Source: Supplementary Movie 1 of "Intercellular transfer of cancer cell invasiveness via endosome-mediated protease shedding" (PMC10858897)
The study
The authors work with invasive human breast cancer cells (MDA-MB-231) and ask how the membrane-bound matrix protease MT1-MMP and the adaptor proteins TKS4 and TKS5 are positioned and handled inside cells. TKS4 and TKS5 carry a PX domain, a type of domain that can bind phosphoinositide lipids.

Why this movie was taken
To test acutely the role of PtdIns3P, a lipid of endosomes. Living cells stably express TKS5-GFP (green) and mCherry-tagged MT1-MMP (red); overlap looks yellow. The paper refers to mCh-MT1-MMP-positive structures in these cells as endosomes. Left panel: DMSO, the solvent control. Right panel: SAR405 (6 µM), an inhibitor of VPS34, the class III PI3-kinase that makes PtdIns3P. Either was added 3 min after imaging began. An image stack covering the whole cell volume was taken every minute for 15 min on an OMX V4 microscope; the clock is printed in each panel. How the stacks are displayed and the scale are not stated.

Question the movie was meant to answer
Does blocking VPS34 affect the distribution of TKS5-GFP or mCh-MT1-MMP, compared with DMSO, and if so when and where?

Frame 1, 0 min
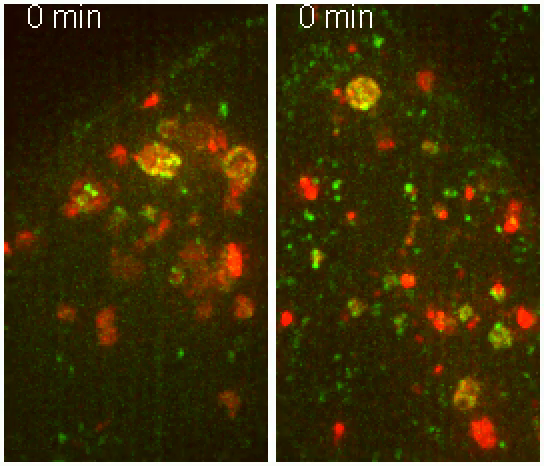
MT1-MMP is a transmembrane protease, so it travels in the membranes of endosomes, and in other work on invasive cells it is recycled from late endosomes to the surface, where it degrades matrix at invadopodia. TKS5 is a soluble scaffold that must be recruited to membranes. Its PX domain can bind phosphoinositides, and if VPS34-made PtdIns3P helps hold it on endosomes, blocking the kinase should release TKS5 as existing lipid is consumed by phosphatases and PIKfyve. MT1-MMP, anchored through the bilayer, should stay put at first.

Neither cell has been treated yet, so both show the baseline. TKS5 already sits on a subset of MT1-MMP endosomes: in each cell it coats large, round ones as patchy rims and bright spots, suggesting recruitment to membrane subdomains. Many other MT1-MMP compartments carry little TKS5, so the protease alone does not predict recruitment; they probably differ in lipid or maturity. TKS5 also forms small puncta lacking obvious MT1-MMP, possibly at the plasma membrane or on small vesicles, above a faint, probably cytosolic haze. These puncta are more numerous in the cell destined for SAR405, a difference that precedes the drug, so each cell is best compared with its own start.

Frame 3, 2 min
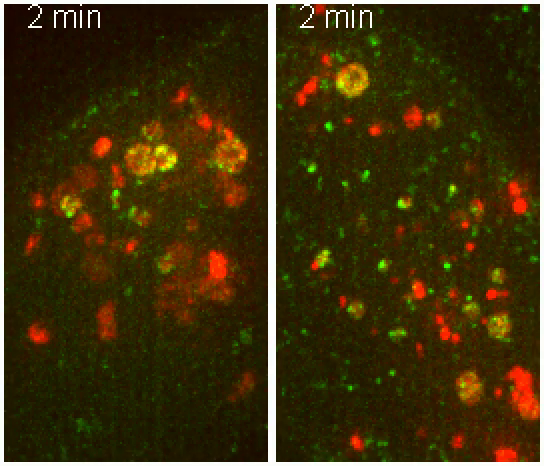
Both cells are still untreated, and the TKS5 coat proves stable on large endosomes even though the compartments themselves keep moving. The big round MT1-MMP endosomes in each cell drift only slightly and keep their patchy TKS5 rims throughout, so recruitment holds at a steady state. TKS5 molecules may still be exchanging with the cytosol, which these frames cannot show. In the DMSO cell, what looked like one coated body now resolves into two touching endosomes, the smaller one richer in TKS5. They may have been docked all along, so this is not clear evidence of fission.

Smaller MT1-MMP carriers with little TKS5 rearrange much more between minutes, probably through motor-driven transport on microtubules, so this mobility does not seem to require a visible TKS5 coat.

In the cell destined for SAR405, the small TKS5-only puncta change places but their number barely falls, by roughly 5-10% in two minutes, about what bleaching would give. They too are near a steady state, so a sharp loss after the drug would carry weight, provided the DMSO cell does not share it.

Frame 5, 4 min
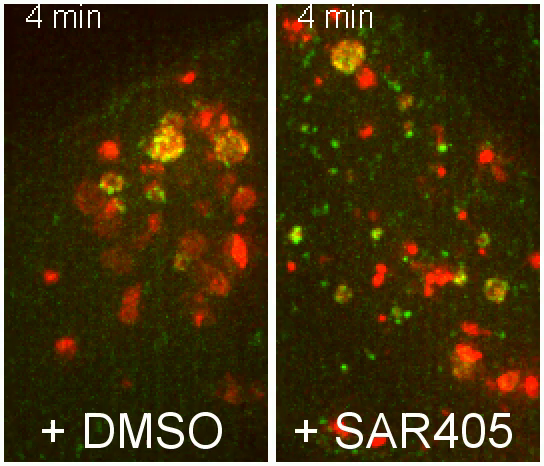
About a minute after SAR405 addition, TKS5 is still held on most of its endosomes, so any loss of PtdIns3P has not yet emptied the coat. In the treated cell, the largest MT1-MMP endosome and several smaller ones keep patchy TKS5 rims. The drug still has to enter the cell and block VPS34, and existing lipid must then be turned over, so a lag is expected. One large endosome deeper in this cell looks poorer in TKS5, but it was already fading around the time of addition and now overlaps a bright MT1-MMP compartment, so it is not yet a convincing drug effect.

MT1-MMP stays in discrete compartments in both cells, and its smaller carriers keep moving, so transport has not stalled.

In the DMSO cell, the two touching TKS5-coated endosomes close up into one compact, brighter body. They may have fused, or one may have slid over the other in depth. Either way, the solvent has not stripped TKS5 from them.

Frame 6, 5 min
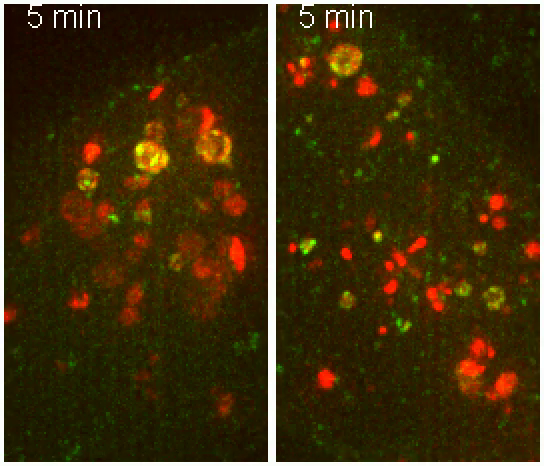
Two minutes after SAR405 addition, TKS5 begins to leave its endosomes in the treated cell. The largest MT1-MMP endosome keeps a complete, patchy rim, but it carries about a sixth less TKS5 than a minute earlier. A mid-sized ring deeper in the cell is down by about a quarter since the drug went in, and the large TKS5-poor endosome near it by more than a third. The cytosolic haze has hardly changed, so bleaching is too slow to explain this; PtdIns3P running down is the likely cause. In other work a VPS34 inhibitor dispersed a PtdIns3P probe from endosomes within one to two minutes [PMC4209782], so a start this early is plausible.

Small TKS5 puncta also drop abruptly, the bright ones by about a third between 4 and 5 min, while the DMSO cell shows no such step. Many of them are therefore probably VPS34-dependent vesicles.

MT1-MMP is retained in its compartments. A central cluster of TKS5-poor carriers spreads into separate, partly elongated bodies, probably pulled along microtubules, so this traffic does not stop when VPS34 is inhibited.

In the DMSO cell, TKS5 rims stay strong while the endosomes shift together. The compact body again shows a large ring with a smaller, TKS5-rich lobe beside it, which favours overlap in depth over fusion.

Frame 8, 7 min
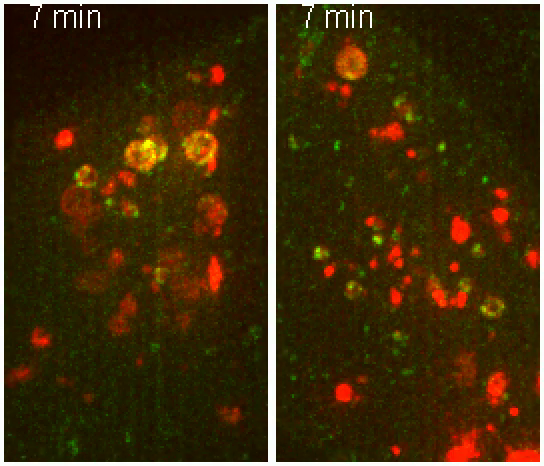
About four minutes after SAR405 addition, TKS5 is leaving several endosomes in the treated cell while MT1-MMP stays behind. The largest endosome sheds it steadily, to about 60% of its starting coat at 6 min and about half at 7 min, and its MT1-MMP signal does not fall. A mid-sized ring deeper in the cell is also down to about half by 7 min, although its remaining TKS5 still outlines a broken rim. This selective, gradual change is what PtdIns3P depletion would predict for a scaffold held by lipid and a protease anchored in the bilayer.

Release is not uniform. The large TKS5-poor endosome deeper in the cell, now clear of its bright neighbour, has gone furthest: it keeps about a sixth of the TKS5 it had at 3 min but more than half of its MT1-MMP. Part of its dimming could be movement or overlap, since both proteins fall, yet TKS5 falls much more. Its coat was weakening before the drug, so it may have held less PtdIns3P to begin with.

In the DMSO cell, large endosomes keep strong TKS5 rims, and the touching pair again resolves into two bodies. MT1-MMP carriers keep moving in both cells.

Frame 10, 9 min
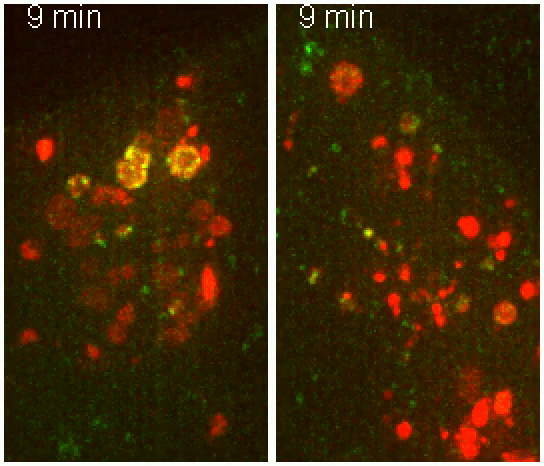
TKS5 release continues smoothly on the largest endosome of the SAR405 cell, to about 40% of its starting coat at 8 min and a quarter at 9 min, while its MT1-MMP holds. A few TKS5 patches still show on its rim at 8 min and only sparse spots at 9 min, so the scaffold does not come back once it starts to leave. At 8 min an elongated MT1-MMP carrier touches this endosome, and it is gone a minute later.

A mid-sized endosome deeper in the cell changes differently: it suddenly becomes rich in MT1-MMP. At 8 min a bright, compact MT1-MMP carrier lies against its ring; at 9 min the carrier is gone and the ring holds about 2.5 times as much MT1-MMP, spread around the membrane. The carrier probably fused and emptied its protease into it. TKS5 on this endosome hardly falls in that minute, so its shift toward MT1-MMP is mostly delivery. If so, delivery between MT1-MMP compartments can still happen with VPS34 inhibited.

One compact spot keeps both proteins. TKS5 puncta near the treated cell's edge also persist, arguing against simple bleaching and suggesting a different anchor there, perhaps another phosphoinositide or invadopodial partners.

In the DMSO cell, the touching pair and its large neighbour keep strong TKS5 rims, so the solvent alone does not explain the loss.

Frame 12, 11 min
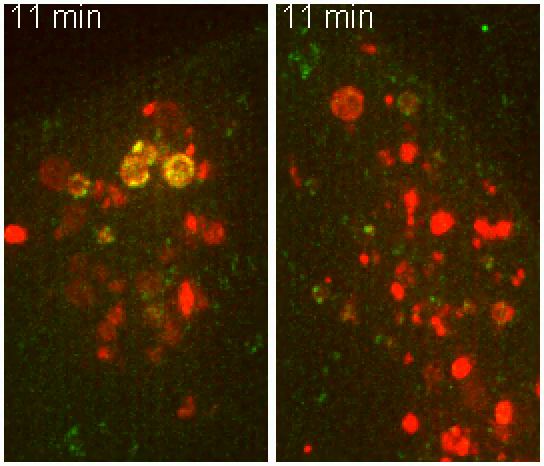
Seven to eight minutes after SAR405 addition, the largest endosome has lost more than 80% of its TKS5 coat. That compartment stays MT1-MMP-rich from 9 to 11 min, with only faint TKS5 traces on its rim and no sign of return. The protease therefore remains in a membrane that has lost most of its scaffold, as expected if VPS34 must keep making PtdIns3P to hold TKS5 there.

Release elsewhere follows the same course. The mid-sized endosome keeps weak TKS5 patches on its ring at 10 min and weaker ones at 11 min, about a quarter of its starting coat. It also keeps most of the MT1-MMP it gained at 9 min. A brief overlap would not leave that lasting gain, so fusion with the bright carrier is the better reading.

The compact double-positive spot dims at 11 min, while TKS5 puncta near the cell edge persist, supporting a separate anchor there.

MT1-MMP carriers keep moving and changing neighbours. In the DMSO cell, TKS5 stays strong on the touching pair, and the coat on its large neighbour has grown brighter since 7 min. General bleaching is therefore an unlikely cause of the loss in the treated cell.

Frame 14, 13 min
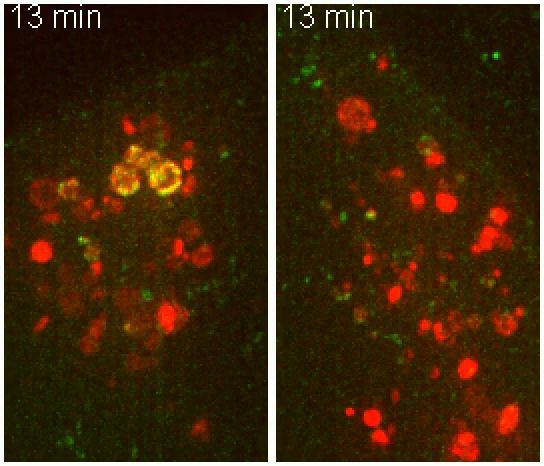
Nine to ten minutes after SAR405 addition, the treated cell has settled into a TKS5-poor state on its largest endosome, which keeps about a tenth of its coat at 13 min and remains MT1-MMP-rich. A small MT1-MMP body bulges from its edge at 12 min, and one lies at a different point on the edge at 13 min. They may be one carrier rolling round or two carriers, and docking, budding and overlap cannot be separated here. The mid-sized endosome is down to about a fifth of its TKS5 at 12 min and a tenth at 13 min, so it is emptying on nearly the same schedule as the largest one.

The compact double-positive spot is brighter again at 12 and 13 min, so its dimming at 11 min was brief. It and the TKS5 puncta near the cell edge probably use anchors less dependent on VPS34, or hold lipid that turns over slowly.

In the DMSO cell, the coated endosomes crowd together yet keep strong, patchy TKS5 rims, so movement and contact do not shed the scaffold.

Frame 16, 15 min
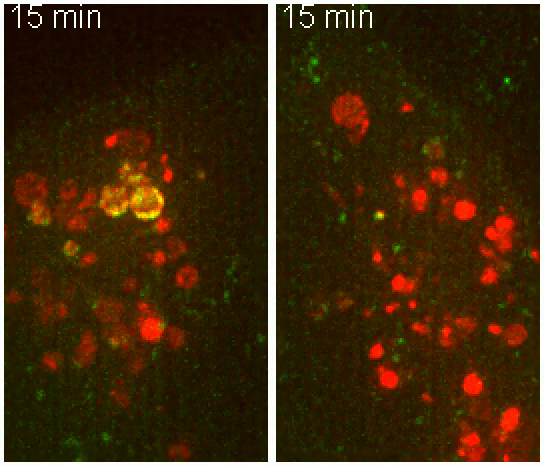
Twelve minutes after SAR405 addition, the largest endosome has lost over 90% of its TKS5 but still holds most of its MT1-MMP, and the mid-sized endosome has almost no TKS5 left. Both coats fell steadily since about 5 min, far beyond the slow dimming of the cytosolic haze that both cells share. The likely mechanism is that TKS5 needs continuing PtdIns3P synthesis to stay on these membranes, though lipid and PX-domain binding are not seen directly. The released TKS5 does not visibly brighten the cytosol, probably because it is diluted there and bleaching offsets it.

Release remains incomplete: the compact double-positive spot, a faint small ring and puncta near the cell edge keep TKS5. At 14 min an MT1-MMP carrier lies just at the edge of the largest endosome, and at 15 min a curved MT1-MMP body runs along that edge. Carriers have met this endosome repeatedly, so these are probably real contacts, but whether one carrier stays attached, and whether it docks or buds, is unclear.

In the DMSO cell, the two large endosomes come together with strong TKS5 rims, while the smaller coated bodies beside them look dimmer and more broken at 15 min. Coats therefore vary without the drug, but the large ones persist. With one cell per condition, the contrast is clear in direction but rests on few endosomes.

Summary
MT1-MMP is anchored in endosomal membranes, whereas the soluble scaffold TKS5 must be recruited to them. At 0 min, TKS5 forms patchy coats on some MT1-MMP endosomes in both cells, while many other MT1-MMP compartments carry little. It also forms small puncta without obvious MT1-MMP.

After addition at 3 min, the SAR405 cell still has its main coats at 4 min. From 5 min TKS5 drains steadily from its largest endosome, to about half at 7 min, a quarter at 9 min and under a tenth by 14 to 15 min, without returning. A mid-sized endosome follows nearly the same course. MT1-MMP stays on both, and its smaller carriers keep moving. The probable mechanism is that VPS34 must keep making PtdIns3P because the lipid is continually consumed, although neither lipid nor PX-domain binding is imaged. In another study, 6 µM SAR405 likewise caused rapid loss of a PtdIns3P-binding protein, WDFY2, from endosomes [PMC6599030].

In the DMSO cell, the large endosomes move and touch but keep strong TKS5 rims to 15 min; one coat brightens while some others dim.

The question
Yes for TKS5: blocking VPS34 is followed by its loss from MT1-MMP endosomes, while MT1-MMP stays on them. Loss begins about two minutes after SAR405, reaches half at about four minutes and more than 80% by seven to eight minutes on the largest endosome. Comparing 4, 7, 11 and 15 min shows it best there, and the large DMSO endosomes keep TKS5 at the same times. Bleaching, which dims the cytosolic haze by about a quarter or less in both cells, is too small to explain it. Small bright TKS5 puncta were nearly stable before treatment and drop by about a third between 4 and 5 min, with no such step in DMSO, so part of their loss is probably also due to the drug. A compact double-positive spot, a faint ring and puncta near the cell edge retain TKS5, so loss is incomplete.

The movie answers clearly for the endosomes shown, but with one cell per condition, and subtler MT1-MMP redistribution cannot be excluded. Bright MT1-MMP bodies do not become clearly more numerous after the drug.

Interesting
First, TKS5 release is uneven: a large TKS5-poor endosome deep in the cell empties earliest, the largest and mid-sized ones follow together, and a compact spot and puncta near the edge persist. In the paper's second movie, TKS5 in basal invadopodia likewise stays after SAR405 while the endosomal spots fade, so some puncta here may be invadopodia. Their TKS5 could be held by PtdIns(3,4)P2, which its PX domain can also bind [PMC3765130], or by protein partners. I am fairly sure of the unevenness, unsure of the cause. Imaging lipid probes and PX-domain mutants alongside TKS5 would test this.

Second, a bright MT1-MMP carrier touching the mid-sized endosome at 8 min is gone at 9 min, and that endosome then holds about 2.5 times as much MT1-MMP and keeps most of it to 15 min. Fusion is likely, and would mean that MT1-MMP delivery between endosomes continues without VPS34 activity. Confidence is moderate from one event; faster imaging with photoactivated MT1-MMP would test it.

Third, MT1-MMP carriers repeatedly meet the largest endosome, at 8 min and again from 12 to 15 min, when one curves along its edge. They could be docking, or tubules failing to detach. Contact is likely, its meaning unknown; the same photoactivation would show the direction of transfer.

